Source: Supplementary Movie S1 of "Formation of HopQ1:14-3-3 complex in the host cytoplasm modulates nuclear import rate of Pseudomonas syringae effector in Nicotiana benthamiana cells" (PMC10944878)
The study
The authors examine how HopQ1, a bacterial protein delivered into plant cells, associates with host 14-3-3 proteins, and what governs its distribution inside the cell.

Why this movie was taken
To follow HopQ1 within living Nicotiana benthamiana leaf cells transiently expressing HopQ1 fused to mDendra2, which changes from green to red fluorescence under 405 nm light. A small spot in the cytoplasm was illuminated continuously (from 20 s onward, according to the related figure). Imaging was focused on the part of the cell containing the nucleus. Top row: wild-type HopQ1. Bottom row: HopQ1-S51A, a variant unable to bind 14-3-3 proteins. Columns: unconverted protein (green), converted protein (red), merge. Confocal, 60x water objective. The printed clock runs from 0.0 to 103.5 s over 46 frames, about 2.3 s apart. No scale bar is shown; the position of the illuminated spot is not marked in the frames supplied.

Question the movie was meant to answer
After photoconversion in the cytoplasm, where does the converted protein go, how fast, and do the two variants behave alike or differently?

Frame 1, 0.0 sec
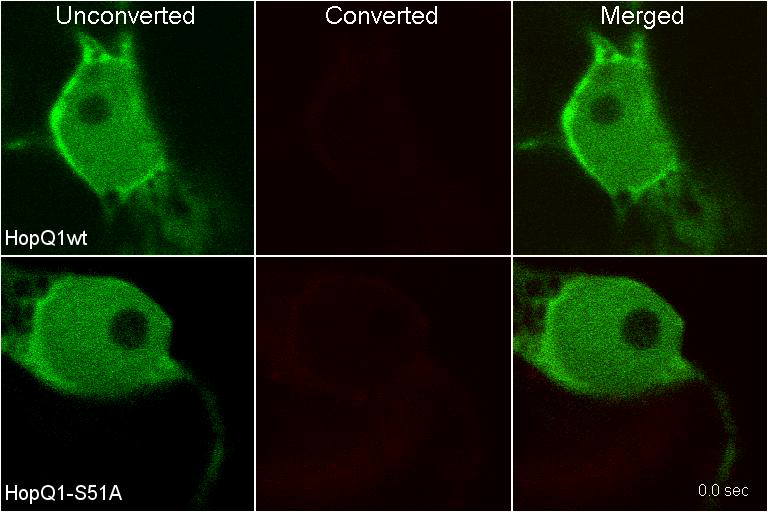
HopQ1-mDendra2 already occupies both compartments of these leaf epidermal cells before any deliberate conversion. In each variant the unconverted protein fills the nucleus but is largely excluded from the round nucleolus. It also marks the cytoplasm, a thin layer pressed around the nucleus by the vacuole and drawn out into strands. Wild-type HopQ1 is up to about twice as bright in the perinuclear cytoplasm as in the nucleoplasm. S51A is more even: its rim is only slightly brighter, and only along the side facing the gapped cytoplasm. That fits S51A being less restrained in the cytoplasm, but one cell of each, at unmatched expression and focus, cannot establish it.

Proteins cross the nuclear envelope through nuclear pores. HopQ1 alone is about 50 kDa (PMC11685791), so the fusion is roughly 75 kDa, above the 40–60 kDa often cited for easy passive passage, though that limit is not sharp (PMC9437005). Rapid entry would therefore suggest carrier-assisted import. In other work, 14-3-3 binding follows HopQ1 phosphorylation, helps maintain its partitioning in the cell and is lost in S51A (PMC11685791); 14-3-3 could mask an import signal, promote export or tether the protein.

Steady-state images cannot separate import from export or retention. Converting a cytoplasmic spot will tag one pool, so its spread through the cytoplasm and any nuclear entry can be timed. The converted channel is now almost dark. Its faint perinuclear trace in S51A is stronger than in the equally HopQ1-rich nucleoplasm, so it is more probably autofluorescence than bleed-through, and gives a low baseline.

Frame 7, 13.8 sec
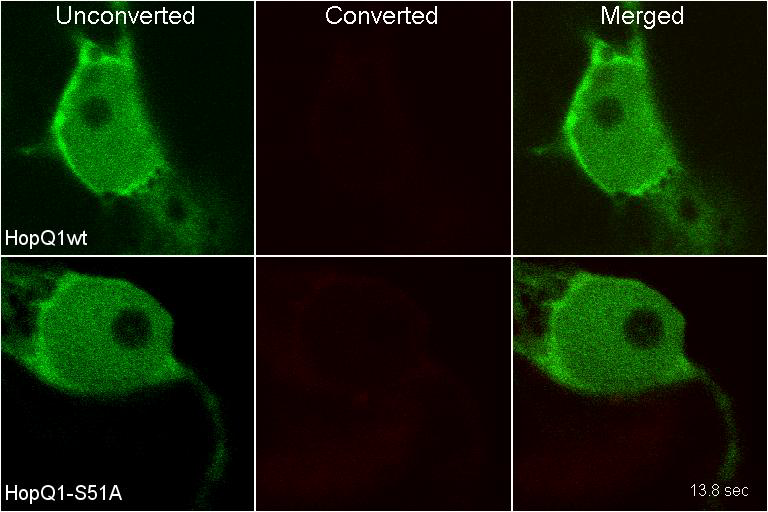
Neither cell has begun redistributing tagged HopQ1: the converted channel stays at baseline in both, as expected before the 20 s illumination. In the S51A cell, part of that faint signal, including a small speck, lies below the nucleus where unconverted HopQ1 is absent, so it is probably autofluorescence or background rather than prematurely converted protein. Imaging alone is therefore converting little mDendra2.

The cytoplasm is alive and moving. Wild-type strands and the dark, organelle- or vacuole-sized gaps beside the nucleus rearrange within seconds, and the cytoplasm flanking the S51A nucleus also shifts, while the nuclei barely move. Actin-myosin streaming is the likely cause, and it could help carry converted protein to the nuclear envelope, alongside diffusion.

The nuclear-to-cytoplasmic balance of unconverted protein shows no clear change, consistent with steady state, though exchange remains invisible. The S51A nuclear signal slips by less than a tenth, a useful measure of how little imaging alone bleaches it.

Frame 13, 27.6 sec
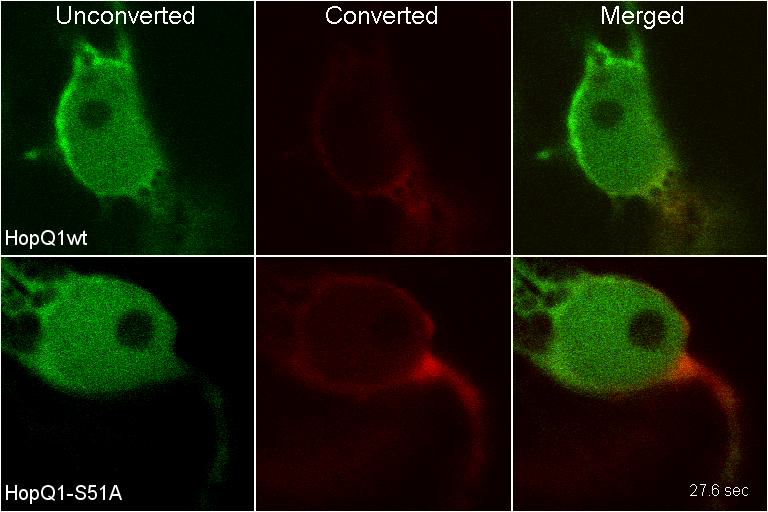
Tagged HopQ1 is now spreading through the cytoplasm faster than it enters the nucleus. Converted protein first stands out at 23.0 s in both cells: in the strand joining the S51A nucleus, and in the cytoplasm below the wild-type nucleus. Within about 5 s it outlines much of each nucleus, so a sizeable fraction of both variants is mobile; diffusion, perhaps helped by streaming, is the likely carrier. Unconverted protein fades most in these same regions, as expected if conversion consumes the local pool. The wild-type nucleus also loses about a sixth of its unconverted signal as illumination starts, with almost no converted gain, so unconverted brightness alone is not a safe measure of exchange.

The nuclear envelope is the slower step. The wild-type nucleoplasm stays near baseline, at about a fifth of its rim's gain. The S51A nucleoplasm has already reached about half of its rim's gain and brightens more than its nucleolus, so this is probably the first import of S51A, though out-of-focus cytoplasm contributes part of it. S51A has much more converted protein where the strand joins, but the rest of its rim is only modestly brighter than the wild-type rim. Supply alone therefore explains the difference poorly, although nuclear signal must still be judged against each cell's own cytoplasm.

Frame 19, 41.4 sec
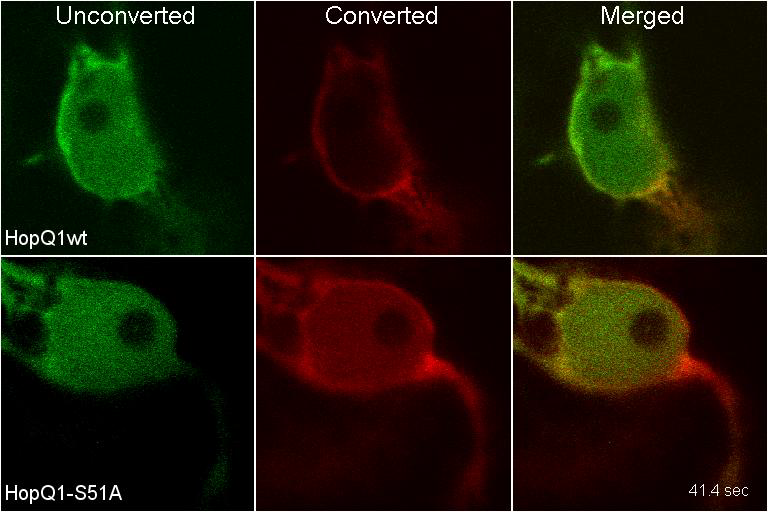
Converted S51A is now accumulating in the nucleus, while converted wild-type HopQ1 stays largely in the cytoplasm. The S51A nucleoplasm brightens steadily over these 14 s, from about half to about nine-tenths of the gain in much of its perinuclear rim, and the nucleolus stands out as an increasingly dark disc. That supports real import over out-of-focus cytoplasm, which should veil the nucleolus too. The nucleoplasm fills almost evenly, so spread inside the nucleus probably outpaces passage through the pores.

Converted wild type now surrounds its nucleus and keeps building up to a rim signal nearly as strong as that of S51A, yet the interior has risen only faintly and stays near a fifth of the rim's gain. With rims this similar, unequal supply is a weak explanation. Loss of 14-3-3 binding probably exposes an import signal or frees S51A from a cytoplasmic tether. Faster export of wild type explains less: rapid two-way traffic should bring the nuclear mixture toward the rim's, and it lags well behind.

Unconverted S51A dims in the nucleus as converted protein arrives, suggesting two-way exchange, though bleaching may contribute.

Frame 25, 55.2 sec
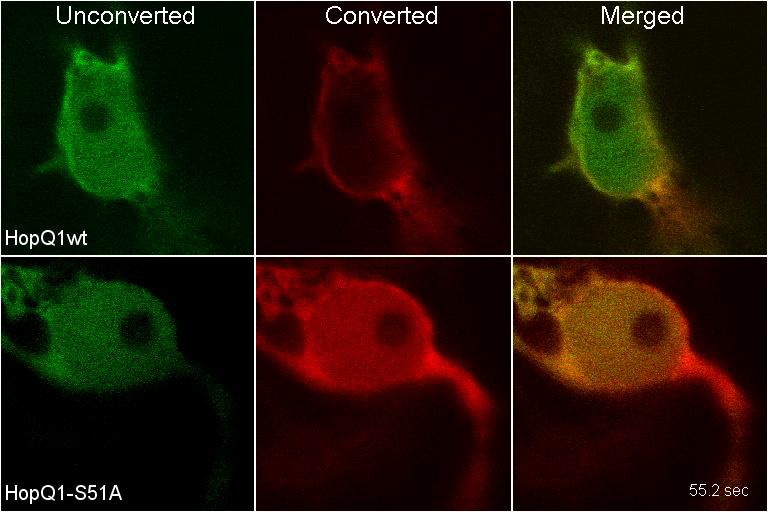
HopQ1-S51A keeps filling the nucleus, while the wild-type protein enters much more slowly. Converted S51A rises steadily in the nucleoplasm, as fast as before, and is now level with much of the perinuclear rim, so import is keeping pace with supply. The nucleolus stays comparatively dark. The strand is still richest in converted protein, whereas the cytoplasm on the nucleus's far side holds a mixture similar to the nucleoplasm's. For S51A, crossing the pores therefore seems not much slower than spreading around the nucleus, which softens my earlier view of the envelope as the slow step.

Converted wild type keeps building up in the gapped cytoplasm and, more slowly, around the rim, and it still marks the thin strand on the opposite side, so it remains mobile. Its nucleoplasm is now gaining measurably, at roughly a sixth of the S51A rate, to about a third of the rim's gain, with the nucleolus faintly darker. Wild type is thus slowed rather than barred; 14-3-3 binding more plausibly masks an import signal or holds HopQ1 in mobile complexes than immobilises it.

Unconverted S51A dims by about a fifth in the nucleus over these 14 s, while wild type barely changes. Before illumination S51A lost much less in a similar time, which favours export and exchange over imaging bleaching alone.

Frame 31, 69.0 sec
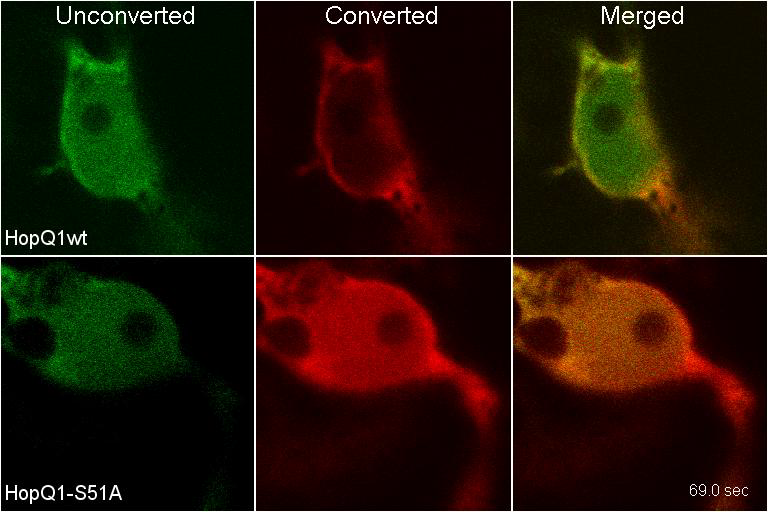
HopQ1-S51A is now close to evenly shared between nucleus and nearby cytoplasm. Converted S51A still rises in the nucleoplasm, at less than half the earlier rate, and the rim stands out mainly where the converted-rich strand joins. The unconverted nuclear pool keeps dimming. Cytoplasm on the far side, among the vacuole- or organelle-sized gaps, stays less converted than the nucleoplasm, probably because unconverted protein arrives from elsewhere in the cell. Pore passage is therefore hardly a barrier for S51A. The strand swells and reshapes within seconds, so streaming continues.

Wild-type HopQ1 keeps a strong contrast: converted protein marks the rim and strands, while the nucleoplasm remains mostly unconverted. Yet the interior goes on rising at an unchanged slow rate and holds a little over a third of the rim's gain. Its mixture is still only about half as converted as the rim's, so exchange in both directions must be slow. Slow entry, probably from 14-3-3 masking an import signal or holding HopQ1 in mobile cytoplasmic complexes, fits, although one cell per variant and unequal conversion limit the comparison.

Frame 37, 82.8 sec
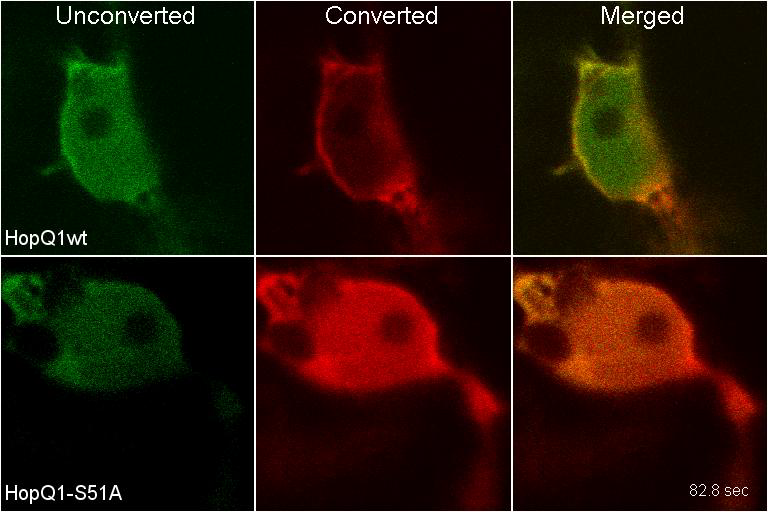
HopQ1-S51A has reached a nearly steady nuclear-to-cytoplasmic balance, but the amount of converted protein on both sides is still climbing. The converted nucleoplasm keeps brightening as fast as in the previous interval and matches most of its rim, as expected if rapid exchange passes each new addition from the illuminated cytoplasm into the nucleus. Unconverted protein keeps dimming there, so the nuclear mix becomes more converted. The far-side cytoplasm gathers into a denser mass around dark, vacuole- or organelle-sized gaps and stays richer in unconverted protein. Streaming or diffusion probably brings this from parts of the cell the light has not reached. The nucleus thus exchanges with cytoplasm of differing composition on its two sides, and could itself be a route across.

Stray 405 nm light might convert some nuclear protein directly, an alternative I had not raised. For S51A, the earlier strand-first signal argues against it as the main source.

Converted wild-type HopQ1 remains concentrated at the rim, and its nucleoplasm continues its slow, even rise as the gapped cytoplasm below the nucleus rearranges. A rise this constant fits slow import, though a little stray conversion would look alike. Cytoplasmic mobility therefore does not suffice for rapid nuclear entry, consistent with 14-3-3-dependent restraint.

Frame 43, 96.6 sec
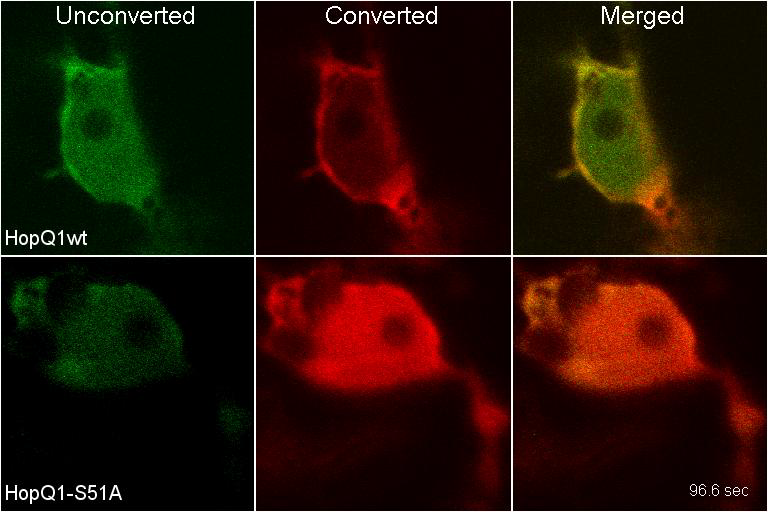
HopQ1-S51A continues to build up in the nucleus, whose mixture has nearly drawn level with the strand that first carried converted protein. Converted nucleoplasm is still rising, with no plateau, and now matches the strand's base and exceeds the swelling, whose neck thins as it drifts away from the nucleus. The swelling dims and its mixture becomes less purely converted, while the nuclear mix continues to shift toward converted. Streaming probably brings in less-converted cytoplasm, although a thinner strand also gives less signal. The nucleus gaining while the strand fades suggests that S51A has built up a sizeable nuclear pool, replenished by exchange with other cytoplasm around it. The far-side cytoplasm recedes around its dark gaps but stays richest in unconverted protein, so the whole cell has not equilibrated.

Wild-type converted protein concentrates in the gapped cytoplasm against the nucleus, and the nucleoplasm remains mostly unconverted. Even so, the nucleoplasm has gained about half as much converted signal as the rim, and the nucleolus is clearly darker, so slow entry is likely rather than mere haze; bleed-through would not rise while the unconverted signal falls. More than 70 s after conversion first showed, delivery to the envelope still has not evened the nuclear and rim mixtures, as 14-3-3 restraint predicts.

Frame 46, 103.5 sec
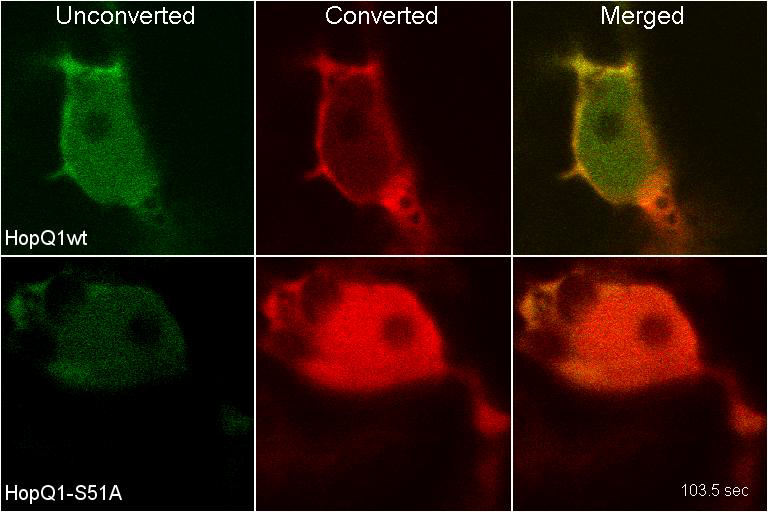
HopQ1-S51A remains evenly shared between nucleus and nearby cytoplasm while its converted pool keeps growing, and wild-type HopQ1 remains restrained from rapid entry. Converted S51A still rises in the nucleoplasm, without filling the display range, and stays at or slightly above the rim level. What has settled is the partition, not the amount, presumably because the cytoplasmic spot is still being illuminated. Unconverted S51A dims further there, so exchange probably continues, with some bleaching possible. The far-side cytoplasm still holds the least-converted mixture as it thins around its dark gaps. The strand's swelling drifts a little farther from the nucleus, as streaming would produce.

Converted wild type stays most concentrated in the rim, strands and gapped cytoplasm, some 80 s after conversion first showed. Its nucleoplasm has nevertheless gained about half of the rim's converted signal, and its mixture is roughly 60% as converted as the rim's. S51A had approached its rim level within about 20 s. Wild type therefore spreads freely but crosses slowly, which favours 14-3-3 masking an import signal or holding HopQ1 in mobile complexes. The movie does not show 14-3-3 itself, and these two unequally converted cells cannot separate those mechanisms.

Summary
HopQ1 occupies both cytoplasm and nucleoplasm but is largely excluded from the nucleolus. Streaming and probably diffusion spread it through the cytoplasm, and nuclear pores control its exchange with the nucleus. Before illumination (0 to about 20 s), converted signal stays at baseline. At 23.0 s converted protein first stands out in the cytoplasm of both cells, and by 27.6 s it outlines much of each nucleus. S51A already shows nuclear signal then, reaches about nine-tenths of the gain in much of its rim by 41.4 s and is level with it by 55–69 s. That balance then holds while the converted amount keeps rising to 103.5 s, without a plateau, as illumination continues. Its unconverted nuclear pool falls by nearly two-thirds, faster than before illumination, suggesting two-way exchange with some bleaching. Converted wild type reaches the rim and strands and moves within them, but its nucleoplasm rises slowly and steadily, from about a fifth of the rim's gain at 41.4 s to about half at 103.5 s. In other work, 14-3-3 binding follows HopQ1 phosphorylation, helps maintain its partitioning and is lost in S51A (PMC11685791). That contact probably masks an import signal or holds HopQ1 in mobile cytoplasmic complexes.

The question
Converted protein of both variants spreads through the cytoplasm to the nuclear rim within about 5 s of first standing out, but the variants differ in nuclear entry. S51A is detectable in the nucleus within about 5 s and close to its rim level within about 20 s; wild type enters too, but its nuclear mixture is only about 60% as converted as its rim's after 80 s. Judged against each cell's own rim, the nuclear pool follows with a response time of roughly 3–11 s for S51A and 20–65 s for wild type. The contrast is clear at 41.4, 55.2, 82.8 and 103.5 s, against baselines at 0.0 and 13.8 s. Early rim signals are similar in the two cells, so unequal supply is not the main reason. The movie answers destination and approximate timing clearly for these cells, but the variant comparison and its cause only partly: there is one cell each, out-of-focus cytoplasm and stray conversion could add to nuclear signal, and 14-3-3 is not imaged.

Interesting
1. Wild-type HopQ1 keeps a substantial unconverted nuclear pool that mixes only slowly with the converted rim. Export as well as import may be slow, perhaps because 14-3-3 also binds HopQ1 inside the nucleus. The constant rise could also include a little stray nuclear conversion. Moderate confidence. Convert a nuclear spot and time its exit, with and without export inhibitors or a 14-3-3 inhibitor.

2. S51A's nucleoplasm becomes more converted than the far-side cytoplasm. The nucleus may act as a reservoir or shortcut across the cell, while streaming brings in unconverted protein. The difference is clear, its cause uncertain; stray nuclear conversion could contribute. Block streaming with latrunculin, use import-blocked HopQ1, and convert spots at varied distances.

3. Dark rounded compartments gather against the S51A nucleus: one is already there by about 20 s, before converted protein appears, and a second presses in from about 60 s. They could be vacuolar lobes or plastids moving by normal streaming; 405 nm light cannot explain the arrival of the first. Low confidence, and focus drift is possible. Image tonoplast and plastid markers in three dimensions, with non-illuminated controls.

